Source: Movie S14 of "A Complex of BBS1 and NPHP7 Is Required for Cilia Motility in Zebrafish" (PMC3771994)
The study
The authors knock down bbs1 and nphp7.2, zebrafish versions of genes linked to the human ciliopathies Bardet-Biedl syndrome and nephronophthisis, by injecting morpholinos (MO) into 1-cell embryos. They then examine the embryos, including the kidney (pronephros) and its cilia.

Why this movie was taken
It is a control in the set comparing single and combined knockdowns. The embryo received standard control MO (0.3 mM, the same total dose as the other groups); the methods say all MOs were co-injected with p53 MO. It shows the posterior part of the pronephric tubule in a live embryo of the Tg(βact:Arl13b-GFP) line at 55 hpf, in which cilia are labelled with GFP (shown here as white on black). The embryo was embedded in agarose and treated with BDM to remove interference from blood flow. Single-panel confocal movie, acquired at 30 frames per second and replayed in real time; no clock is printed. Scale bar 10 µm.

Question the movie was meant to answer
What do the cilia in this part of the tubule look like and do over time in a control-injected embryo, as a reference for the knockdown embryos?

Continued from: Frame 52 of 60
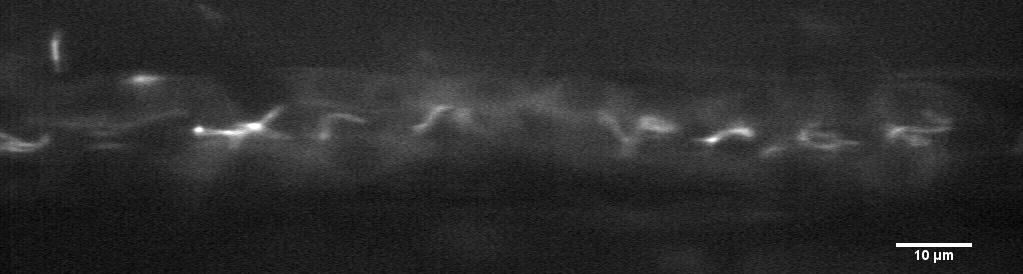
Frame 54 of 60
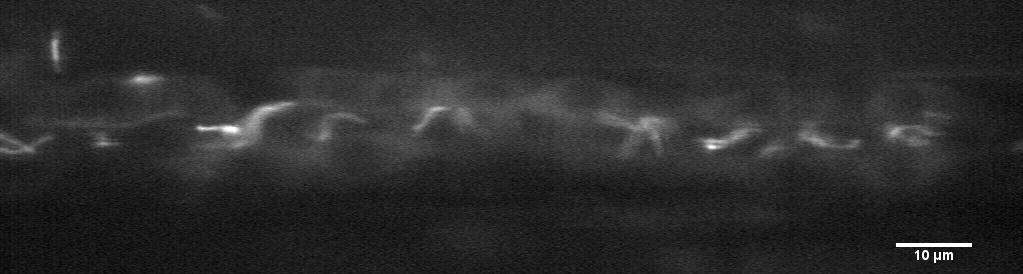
The bright cluster now parts into two cilia, supporting the crossing seen in the previous note. The one with the fixed end spot swings back into focus after about 0.3 s as a compact spot: the line beyond it disappears within about 33 ms and its inner stretch brightens into a steady rod of roughly 5–6 µm. Its partner first smears into separate upper and lower limbs, then forms a continuous S of about 12 µm that passes just beyond the rod's tip, so the two limbs again look like one fast-moving axoneme. The end spot stays put but dims as the rod's outer end brightens, probably because the in-focus part has moved outward along the cilium; the spot's brightness alone is therefore weaker evidence for a base than its fixed position.

The forked beater goes from arch to trough to oblique fork, resuming its three-frame order at least briefly, while the tent-shaped group joins up and breaks again. The V-shaped group spreads into several crossing limbs, further favouring overlapping cilia. The arched pair's mobile half holds its raised position, and the hooked cilium keeps its drooping arm.

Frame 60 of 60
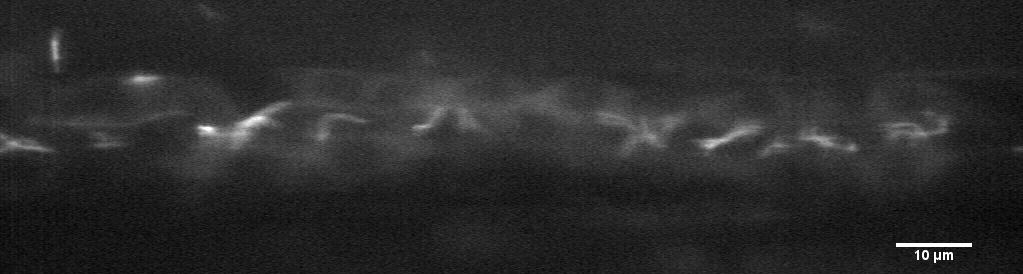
The control tubule's cilia keep beating to the end of the recording, and the cilium with the fixed end spot again bends out of focus: its rod holds at about 5 µm, then shrinks to roughly 2 µm over about 130 ms. Its five collapses are now about 15, 10, 15 and 17 frames apart, and each passes through the same order of shapes. A beat near 30 Hz would need to wander by only a few percent to produce that unevenness, although a genuinely slow, irregular beat would look alike. Its partner alternates between split and joined limbs, and now ends as a continuous step.

The forked beater returns to an oblique form every third frame, though its intermediate shapes vary, while the V-shaped and tent-shaped groups alternate every second frame. The arched pair's mobile half falls over two or three frames and rises again, ten frames after its last drop, so I called its schedule too regular. The hooked cilium, only part-way through its third cycle, barely changes, so its apparent rate has fallen since the start.

The baseline is therefore vigorous, sustained bending without one shared apparent rhythm; true frequencies and fluid flow remain unmeasured.

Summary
The posterior pronephric tubule carries filtrate toward the cloaca, and its motile cilia are known to help drive that flow. Arl13b-GFP in the ciliary membrane shows cilia strung along a narrow axis, many with roughly 6–12 µm traceable. Within the first 33 ms, several change shape while a straight cilium outside the tubule stays still. That excludes tissue drift, and dynein-driven bending is the likely cause.

Bending lasts the full 2 s, with different apparent rhythms. The near limb of the tent-shaped group alternates almost every two frames, whereas its far part changes at an apparent 8 Hz, so two cilia probably meet there. The V-shaped group alternates less regularly. The forked beater between them switches between three-frame and two-frame repeats. The arched pair's mobile half rises and drops near 4 Hz. In the bright cluster, one cilium keeps a fixed end, probably its base, and collapses to a spot near 0.1, 0.6, 0.9, 1.4 and 2.0 s as it bends out of focus; its partner splits and joins faster. The hooked cilium runs gradually through hook, shallow S and step, regaining its hook by about 0.6 s and again by about 1.5 s.

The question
The movie answers this partly. In this control embryo, cilia are numerous, long and wavy, and line up along the presumed lumen. They beat throughout, with repeating cycles in several cilia but no shared apparent rhythm. Frames 1 and 2 show the first movement, frames 5–7 and 15–19 the two- and three-frame repeats, frames 16–33 the cluster cilium's collapse and return, and frames 1–19 one full cycle of the hooked cilium. In companion movies of the posterior tubule, an uninjected control also moves almost everywhere, while the cilia of a combined knockdown hardly move. These are single embryos. True beat frequency and full length remain unknown because of 30 Hz sampling, a single focal plane and overlapping cilia; apparent wave directions may be reversed by the sampling. Fluid flow and lumen width are not measured. Lengths are a baseline only for this line: in Kupffer's vesicle, extra Arl13b lengthened cilia from about 6.4 to 9.5 µm without changing their beat of about 34–36 Hz [PMC5383854].

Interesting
Neighbouring cilia show different apparent rhythms. Each cell may set its own beat rate, with weak hydrodynamic coupling. I am fairly sure the rhythms differ, but not what the true rates are. Imaging at several hundred frames per second, with bead tracking, would measure frequencies and any effect on flow.

The cluster cilium's collapses are uneven, about 15, 10, 15 and 17 frames apart, but always follow one order, with the in-focus stretch moving toward the fixed end. Bends in most cilia travel from base to tip, so this could be a beat just below 30 Hz seen in reverse, wandering by a few percent. A slow, irregular beat remains possible. Confidence is low, because focus changes could also shift the bright stretch. Fast imaging would separate these.

The hooked cilium's bend instead seems to move outward, and its cycle lengthens from about 18 to 25 frames, with the third unfinished 16 frames after it began. It could be a slower ciliary type or a fast beater whose rate drifts toward a multiple of the frame rate, possibly with light exposure or BDM. I am unsure. Recording the same cilia at two frame rates, with basal bodies labelled and light and drug varied, would test this and show which limbs share a cell.

